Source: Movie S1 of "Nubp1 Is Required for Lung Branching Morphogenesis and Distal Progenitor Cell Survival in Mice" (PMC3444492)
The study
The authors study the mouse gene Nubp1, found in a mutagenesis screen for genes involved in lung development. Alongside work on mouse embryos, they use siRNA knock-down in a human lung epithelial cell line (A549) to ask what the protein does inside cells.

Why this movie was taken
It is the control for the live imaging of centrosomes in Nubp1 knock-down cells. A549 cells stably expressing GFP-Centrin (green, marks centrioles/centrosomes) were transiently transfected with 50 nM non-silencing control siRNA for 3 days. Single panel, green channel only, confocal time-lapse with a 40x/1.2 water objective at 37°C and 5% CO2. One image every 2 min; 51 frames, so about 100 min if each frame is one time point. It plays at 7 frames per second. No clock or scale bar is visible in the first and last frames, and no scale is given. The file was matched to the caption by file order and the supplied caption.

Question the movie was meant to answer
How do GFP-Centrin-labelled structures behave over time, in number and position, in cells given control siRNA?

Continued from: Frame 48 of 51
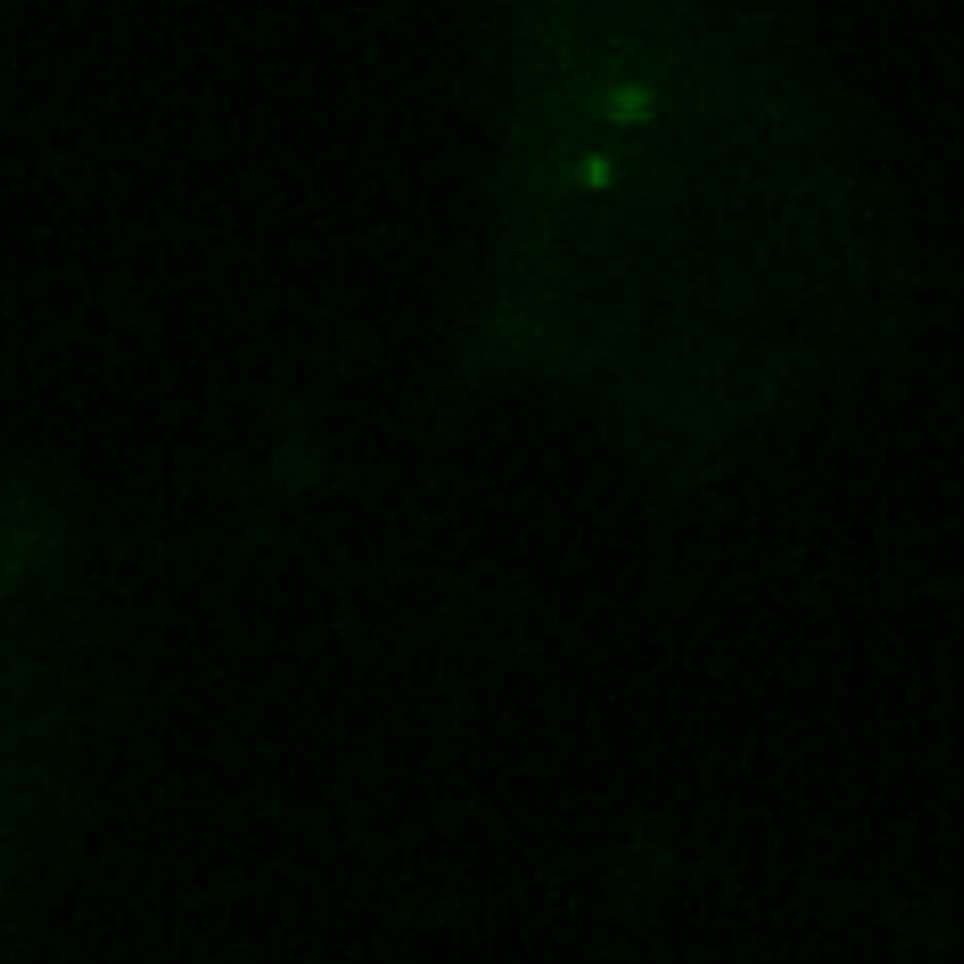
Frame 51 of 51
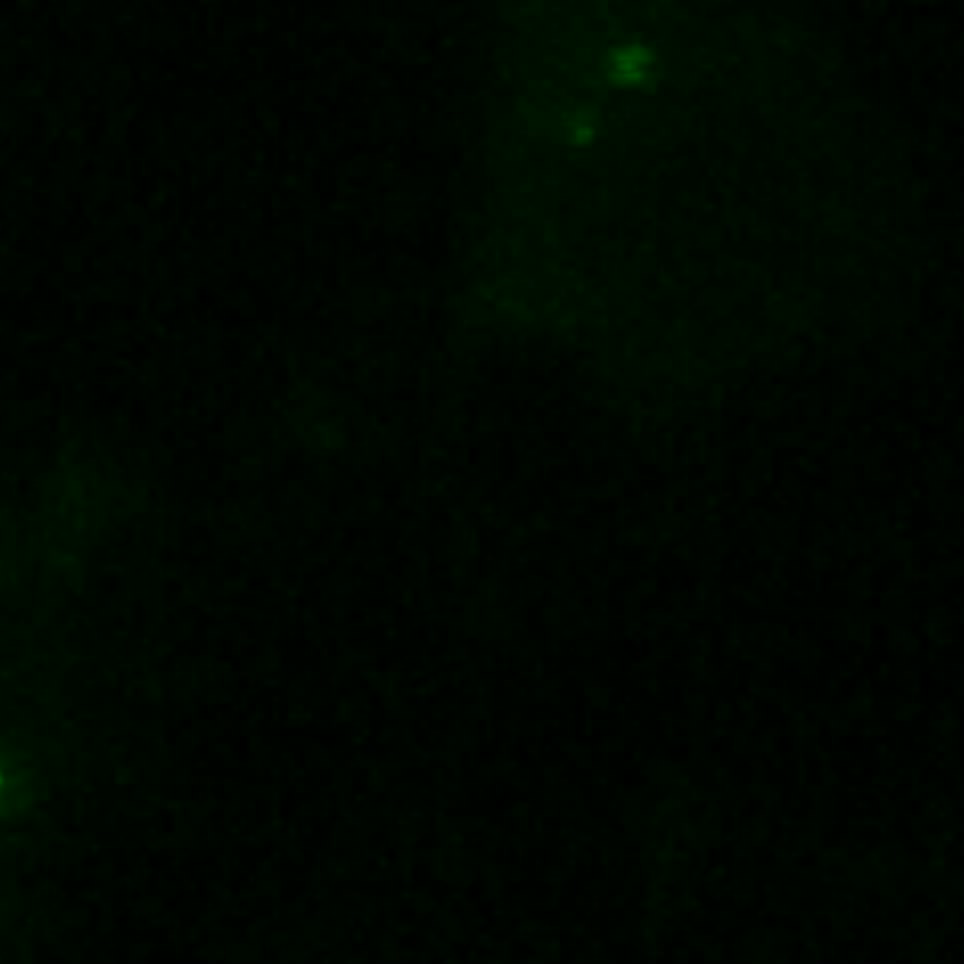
The control cell's centrioles, or centriole pairs, stay loosely coupled: over these last 6 minutes the trailing focus catches up in the first 2-minute interval, narrowing the gap by about a fifth. Then the leading focus draws ahead again, ending slightly wider than at the start. Even at its narrowest the gap remains wider than before the pair loosened, so the change in spacing lasts. But its swings fit a slack tether, or changing tilt, better than steady movement toward spindle poles. The transient interphase splitting described in other human cells [PMC5918241] remains a possible match.

Both foci, the probable nucleus and the rear margin advance by similar amounts, so cell migration probably carries most of the net motion. The brightness order flips again, supporting focus as its cause.

A GFP-Centrin focus with a halo enters at the edge of the field, far from this cell, within the haze of what is probably a neighbouring cell moving into view. It is probably that neighbour's centrosome, not an extra one here. Over about 100 minutes, the tracked cell shows no clear gain beyond two foci, though unresolved daughters prevent an exact centriole count.

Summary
The A549 cell keeps its centrioles, marked by GFP-Centrin, as a small linked group while it migrates. At 0 min they form one two-lobed focus beside the probable nucleus, on the side facing a long, pointed extension. By 16 min two foci are distinct, too soon after the single point for new centrioles to have been built, so tilt or defocus probably hid one. The pair then turns and rocks. One focus blurs into its surround from about 56 min and is clear again by 74 min.

The centrosome crosses about half the field in 100 min, toward the extension. Between about 16 and 34 min it advances ahead of the nucleus; around 44 to 54 min the rear of the cell retracts and catches up, so cell migration carries most of the motion. The gap between the foci grows in stages: about steady to 48 min, nearly twice as wide at 74 to 80 min, then clearly wider from a jump at 86 to 88 min. It ends about three times that at 26 min, so the pair loosened overall. Stretch or release of the linker, under microtubule forces, is a likely but untested cause. No rounding or spindle forms.

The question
In this control cell, GFP-Centrin marks at most two distinct foci throughout, with no lasting gain or loss. They stay near the front side of the nucleus, travel with the cell, and remain neighbours despite the late widening to roughly a quarter of the nucleus's width. Frames 14, 28, 41 and 51 show two foci; frame 1 shows them merged, and around frame 35 one is indistinct. The focus at the field edge in frame 51 probably belongs to a neighbour. By contrast, the paper's Nubp1 knock-down movie shows a cell with several foci, often four or more, spread along its length.

The movie answers partly. Position is clear, but the exact centriole number is not, because daughters may be unresolved. One cell over 100 minutes, without a full division, cannot define the normal range or, against one knock-down cell, the effect of Nubp1.

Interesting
Late in the movie the gap widens because the leading focus roughly keeps up with the advancing cell, while the trailing one covers only about half the distance its rear does. This could be interphase splitting, which in other human cells is transient and often repeated [PMC5918241], or late-G2 linker release. I am fairly sure of the widening, less so of its cause. A cell-cycle reporter, z-stacks and a Nek2 inhibitor could test it.

The centrosome lies ahead of the probable nucleus in the direction of travel, as is common in other slow-moving cells [PMC9179490], and for a time moves forward before the nucleus and rear follow. I am fairly sure the cell migrates and moderately sure of this order. A small patch beside it takes a different path and could be part of another cell. Membrane and nuclear markers with a fixed reference bead would test this.

A halo, sometimes lobed, surrounds the foci, notably in frames 28 and 51. It could be centriolar satellites or unresolved daughters, but defocus and compression could mimic it, so confidence is low. Staining for PCM1 and Sas-6, with super-resolution imaging, would distinguish these.

